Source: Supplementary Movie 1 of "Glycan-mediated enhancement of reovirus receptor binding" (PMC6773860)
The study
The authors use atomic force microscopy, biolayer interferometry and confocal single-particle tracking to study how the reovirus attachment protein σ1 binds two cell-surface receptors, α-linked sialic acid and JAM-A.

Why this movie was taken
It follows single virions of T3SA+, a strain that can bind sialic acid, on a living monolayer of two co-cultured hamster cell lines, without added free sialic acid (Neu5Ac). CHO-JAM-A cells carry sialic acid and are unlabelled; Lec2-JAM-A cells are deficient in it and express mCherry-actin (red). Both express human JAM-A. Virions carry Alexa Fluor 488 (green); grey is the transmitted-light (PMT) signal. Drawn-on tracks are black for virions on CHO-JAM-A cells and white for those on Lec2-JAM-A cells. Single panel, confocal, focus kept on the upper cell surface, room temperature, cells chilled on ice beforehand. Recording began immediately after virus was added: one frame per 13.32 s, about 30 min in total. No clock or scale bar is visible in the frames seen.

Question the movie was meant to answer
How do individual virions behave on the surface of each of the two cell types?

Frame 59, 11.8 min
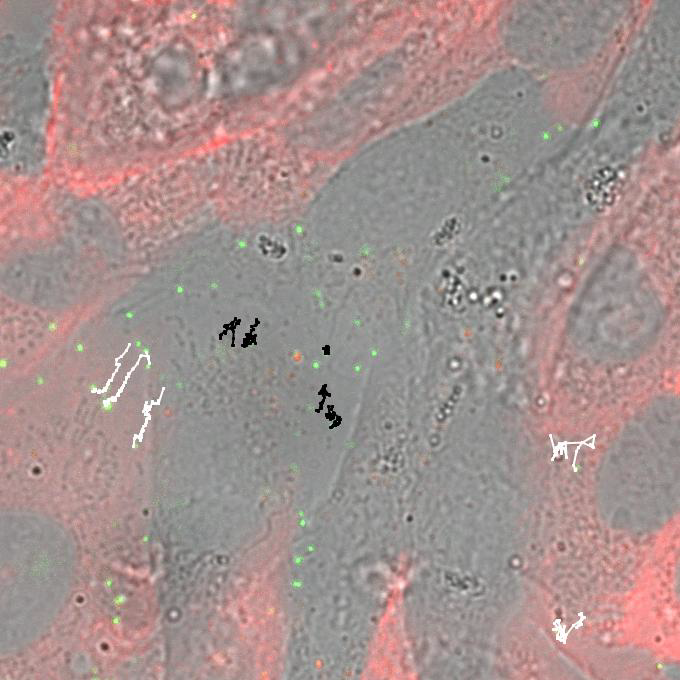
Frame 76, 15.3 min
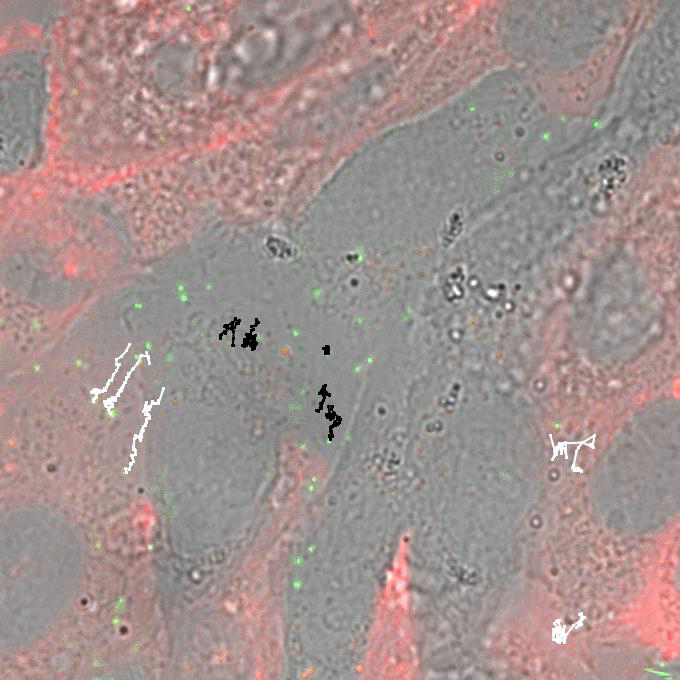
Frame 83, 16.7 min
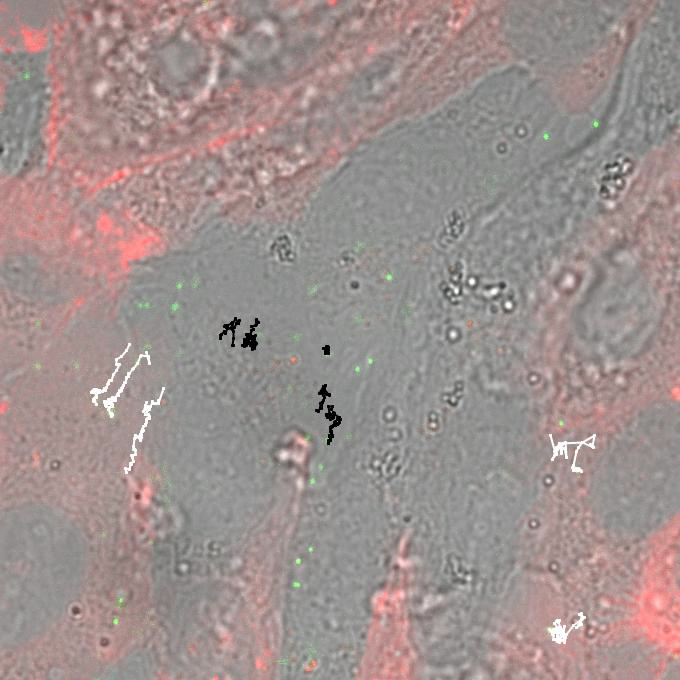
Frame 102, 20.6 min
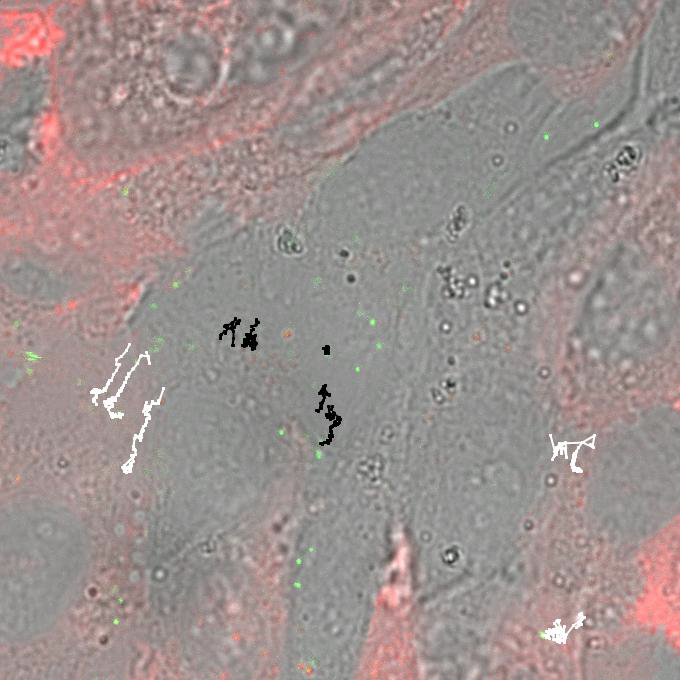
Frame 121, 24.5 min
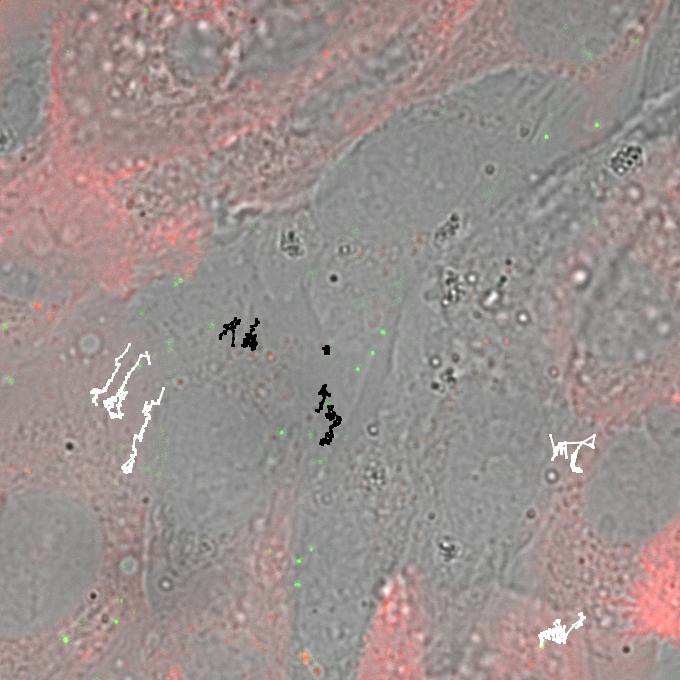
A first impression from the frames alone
The steadiest virions ignore the moving cells beside them and probably lie on another level. Seen: a trio and a pair scarcely move after about 12 min while adjacent margins protrude, ruffle and withdraw. They kept most of their brightness at 15–17 min when many surface virions dimmed. Inference: they are probably on exposed substrate or beneath margins, so counting them as receptor-bound border virions would overstate confinement on CHO-JAM-A cells.

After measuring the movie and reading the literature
Steadiest virus particles look fixed to the dish
Five of the steadiest virus particles in this movie share one tiny common drift and stay put while nearby cell edges move past, so they behave as if fixed to the dish, although whether they lie on the dish, under a cell or on its upper surface was not measured.

Not tested: no z-stack, cell-free dish or receptor-blocking data exist here, so neither the height of these virions nor what holds them is known. The only indirect depth test was inconclusive. At the focus-like dimming the pair kept about 90% of its signal, but the trio kept 64-75%, within the 39-107% of nine moving tracks.

The steadiness itself is real in 5 of 5 named particles. From frame 59 to 148 each shifts 0.6-2.3 px net. With common drift removed, 9 of 31 long tracks move at most 1.2 px in ten frames and 22 move at least 3.3 px, so the tracker could see motion.

The strongest evidence is a shared frame. A trio particle and a pair particle 549 px apart, beside different cells, change separation by 0.2 px; another such pairing changes 0.9 px. Meanwhile a red lobe retreats past the left pair member, although part of the measured retreat coincides with a drop in signal. A red process crosses the right pair member at frames 116-125 and leaves without carrying it. Beside the trio the margins move less and do not sweep over it. Virions riding on living membranes of different cells would be unlikely to stay so rigid; attachment to the dish or its coating is the simplest reading. Dish-fixed ventral membrane or adhesions remain possible.

Evidence against: transmitted-light registration found much less drift than the particles show, unresolved; single particles deviate by 2-3 px at times; and Methods intend a confluent monolayer.

The first reader's warning about counting needs correction. Neither trio nor pair is a drawn Movie 1 track; whether they entered particle counts is unknown. The concern applies better to Movie 2, with Neu5Ac: 21 of 67 tracks are unmoving, and 16 of 20 tested follow one drift closely while 4 do not. All 5 drawn black tracks are dots whose direction matches that drift, with mismatches up to 2.3 px. Two sit in a smooth gap that may be bare dish or thin lamella. Fig. 8e shows dots as CHO-JAM-A tracks 4-6. Some of the displayed slowing could therefore be dish attachment; how much of Fig. 8f this affects cannot be judged from one movie.

Movie 4 (T3SA-) has six long tracks creeping the same way, suggestive only. Supplementary Fig. 9's image was not opened.

The nearest known paper opened, PMC3458086, already describes substrate-bound immobile spots biasing tracking. What remains is one more instance, with reovirus. Z-stacks with membrane dye and cell-free dishes with and without Neu5Ac would decide it.

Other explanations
1. Multivalent JAM-A and sialic-acid anchorage on a quiet part of the CHO upper membrane (the paper's reading). For: grey, CHO-looking surroundings; more unmoving particles in the Neu5Ac movie. Against: one shared frame across different cells while margins move; steady from landing in 5 of 5. About 0.2.
2. Held on ventral membrane or at dish-fixed adhesions. For: these can also stay still over a dish (general knowledge). Against: the left pair member stayed when the red lobe withdrew, but a thin unlabelled CHO lamella may have remained. About 0.15; not excluded.
3. Codec freezing or hot pixels. Against: sub-pixel common drift, different arrival times, brightness changes with other particles. Below 0.02.
4. Retained brightness due to brighter or aggregated particles rather than depth. Not excluded; concerns only the brightness argument.

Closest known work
Nearest: PMC3458086 (opened): labelled probes bound non-specifically to the culture substrate give immobile spots that bias live-cell tracking; it warns they cannot simply be discarded, since receptors can be immobile too. Same kind of problem; differs in using labelled proteins. Left as new: only an instance with reovirus virions, recognised by a shared drift.
PMC6940367 (opened): reovirus tethered on purpose to substrate and pulled by the ventral cell side; discusses viruses trapped on matrix. Differs: engineered tethers, not a tracking artefact.
Listing only, not opened: PMC3774629 (dye-driven non-specific binding), PMC2592694 (dengue tracking), PMC6256031 (aquareovirus tracking).

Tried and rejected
Brightness at the focus-like change as a depth test: overlapping classes, not decisive. Spot width: no usable class signal. Transmitted-light registration as an independent drift measure: disagrees in size with the particles and is unvalidated, counted against. Early raw movement of 5-8 px as true motion: rejected, shared by all five. That trio or pair entered the drawn Movie 1 tracks: rejected, no drawn track lies on them. Green loss of the right pair member under the red process (about 2,500 to 734): the measure is green minus red, so it cannot show covering by itself. Movie 3: too few particles. Two final literature searches were refused at the call limit, so "not reported elsewhere" is not claimed.

